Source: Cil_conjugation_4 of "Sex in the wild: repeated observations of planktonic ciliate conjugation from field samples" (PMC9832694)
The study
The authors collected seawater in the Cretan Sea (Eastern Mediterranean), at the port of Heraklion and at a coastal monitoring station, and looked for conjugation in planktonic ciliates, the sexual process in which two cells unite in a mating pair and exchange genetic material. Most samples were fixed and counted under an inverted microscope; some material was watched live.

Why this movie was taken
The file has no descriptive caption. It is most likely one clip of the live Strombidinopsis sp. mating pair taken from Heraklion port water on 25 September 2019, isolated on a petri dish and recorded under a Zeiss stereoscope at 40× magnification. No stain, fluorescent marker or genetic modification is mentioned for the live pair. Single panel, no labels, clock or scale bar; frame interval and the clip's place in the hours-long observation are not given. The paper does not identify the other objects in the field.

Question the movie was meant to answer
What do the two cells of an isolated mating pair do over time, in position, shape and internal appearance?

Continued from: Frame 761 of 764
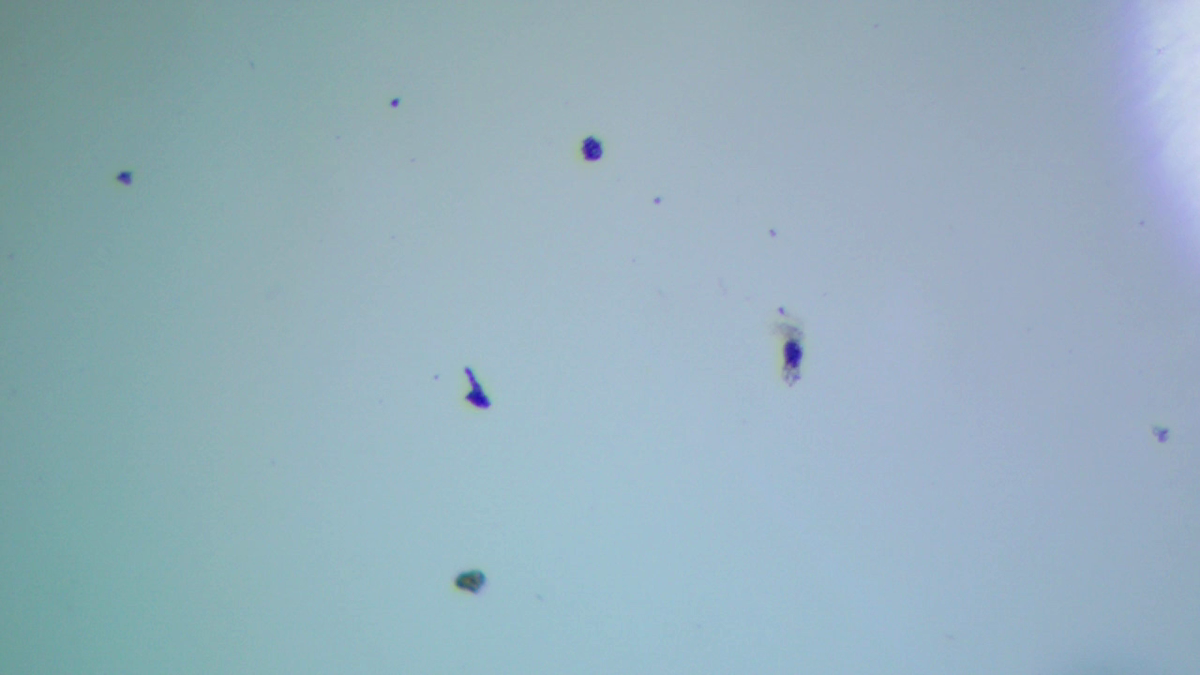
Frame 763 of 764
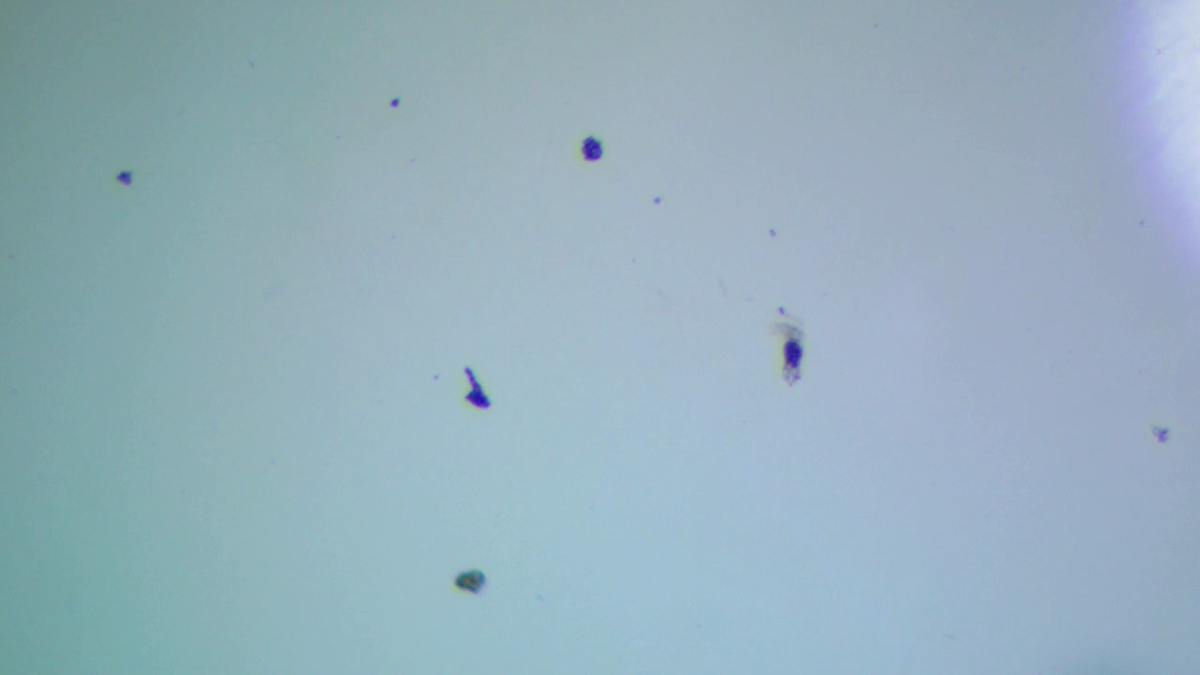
The remaining cell does not visibly change over these last two frames. Its compact dense cytoplasm, clear vacuolated-looking posterior and tapered tip keep their form, and the tiny differences in texture are no larger than frame-to-frame flicker. At about one turn per 105 frames it would roll only about 7 degrees in this time, so the lack of change does not mean that rolling has paused. In the same span the freed partner covered up to about two body lengths, so this cell is still not travelling, whether because it is tethered or weakened. The ragged material at its wide end also holds its shape, and no swimming cell has returned.

The clip thus ends with the likely pair separated: one cell swam off vigorously, while the other stayed behind, apparently intact, alive and rolling. Its immobility alone does not show injury. Completed conjugation, premature separation and a looser attachment all remain possible, because meiosis and nuclear exchange could not be seen in these unstained cells.

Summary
The system is probably a mating pair of Strombidinopsis. Ciliary membranelles around the wide anterior end normally pull such a cell through the water, and conjugation elsewhere requires partners to stay joined while nuclei are exchanged. From frames 1 to 429 the pair stays in place. The elongated cell rolls steadily about its long axis, one turn in about 116 frames, while its partner folds and reopens on its own schedule. From 429 to 461 this mobile, cone-shaped partner swings about the junction, flicks past the pair's axis and folds over the elongated cell, probably driven by uneven ciliary thrust. By 463 it is free, and it swims wide end first on a zigzag, probably helical path until it leaves view by 473. The other cell remains to 763. It keeps rolling, now one turn in about 104 frames, and shuttles by up to about one-seventh of its length, with its tapered end reaching a fixed speck. Fixed granular material, probably mucus or debris, lies at the joint before and after the split. The cells do not re-pair. No clock is given, so durations are unknown.

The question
The movie answers this partly. Position is clear: the pair does not travel, one partner swings (429–461), separates (461–463) and swims away (463–471), while the other stays and shuttles slightly (473–763). Shape is partly answered: the mobile cell's compact, tapered and rounded forms are mostly changing views of a cone, though contraction cannot be excluded. Internal appearance is answered for the stationary cell: its dense and clear parts repeat the same views in the same order and with the same period, and granules sweep from side to side, so rolling explains most of the change. Some cytoplasmic movement may be added. Mating itself is not shown. Fusion, meiosis and nuclear exchange are invisible here, so completed conjugation, early rupture and a looser attachment remain possible.

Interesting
1. The elongated cell makes about four turns before separation while its partner does not turn with it. Tetrahymena pairs are joined by over a hundred membrane pores (PMC12029339), and a junction like that should not allow free turning. The pair may therefore have been at a late, loosened stage, or held by mucus or debris and not by fusion. The independent rolling is clear; what held the cells is a guess. Electron microscopy or a membrane dye at the junction of such pairs would help.

2. The partners behave unequally after separation: one swims at once, the other only rolls in place, about a tenth faster than before. Its motor therefore works, and a posterior hold at the speck is the simplest explanation, though weakness remains possible. Gently freeing the remaining cell, then testing viability and staining nuclei in both, would help.

3. The stationary cell's clear posterior is pliable: in another clip of the same field it is a long tapering cone, in a third it is short and blunt, and here it tapers again to the speck. A rigid case such as a tintinnid lorica would not change like that, so thin, vacuolated cytoplasm is likelier. Whether this reshaping belongs to mating, sticking or stress is unknown; higher magnification and silver staining could decide.

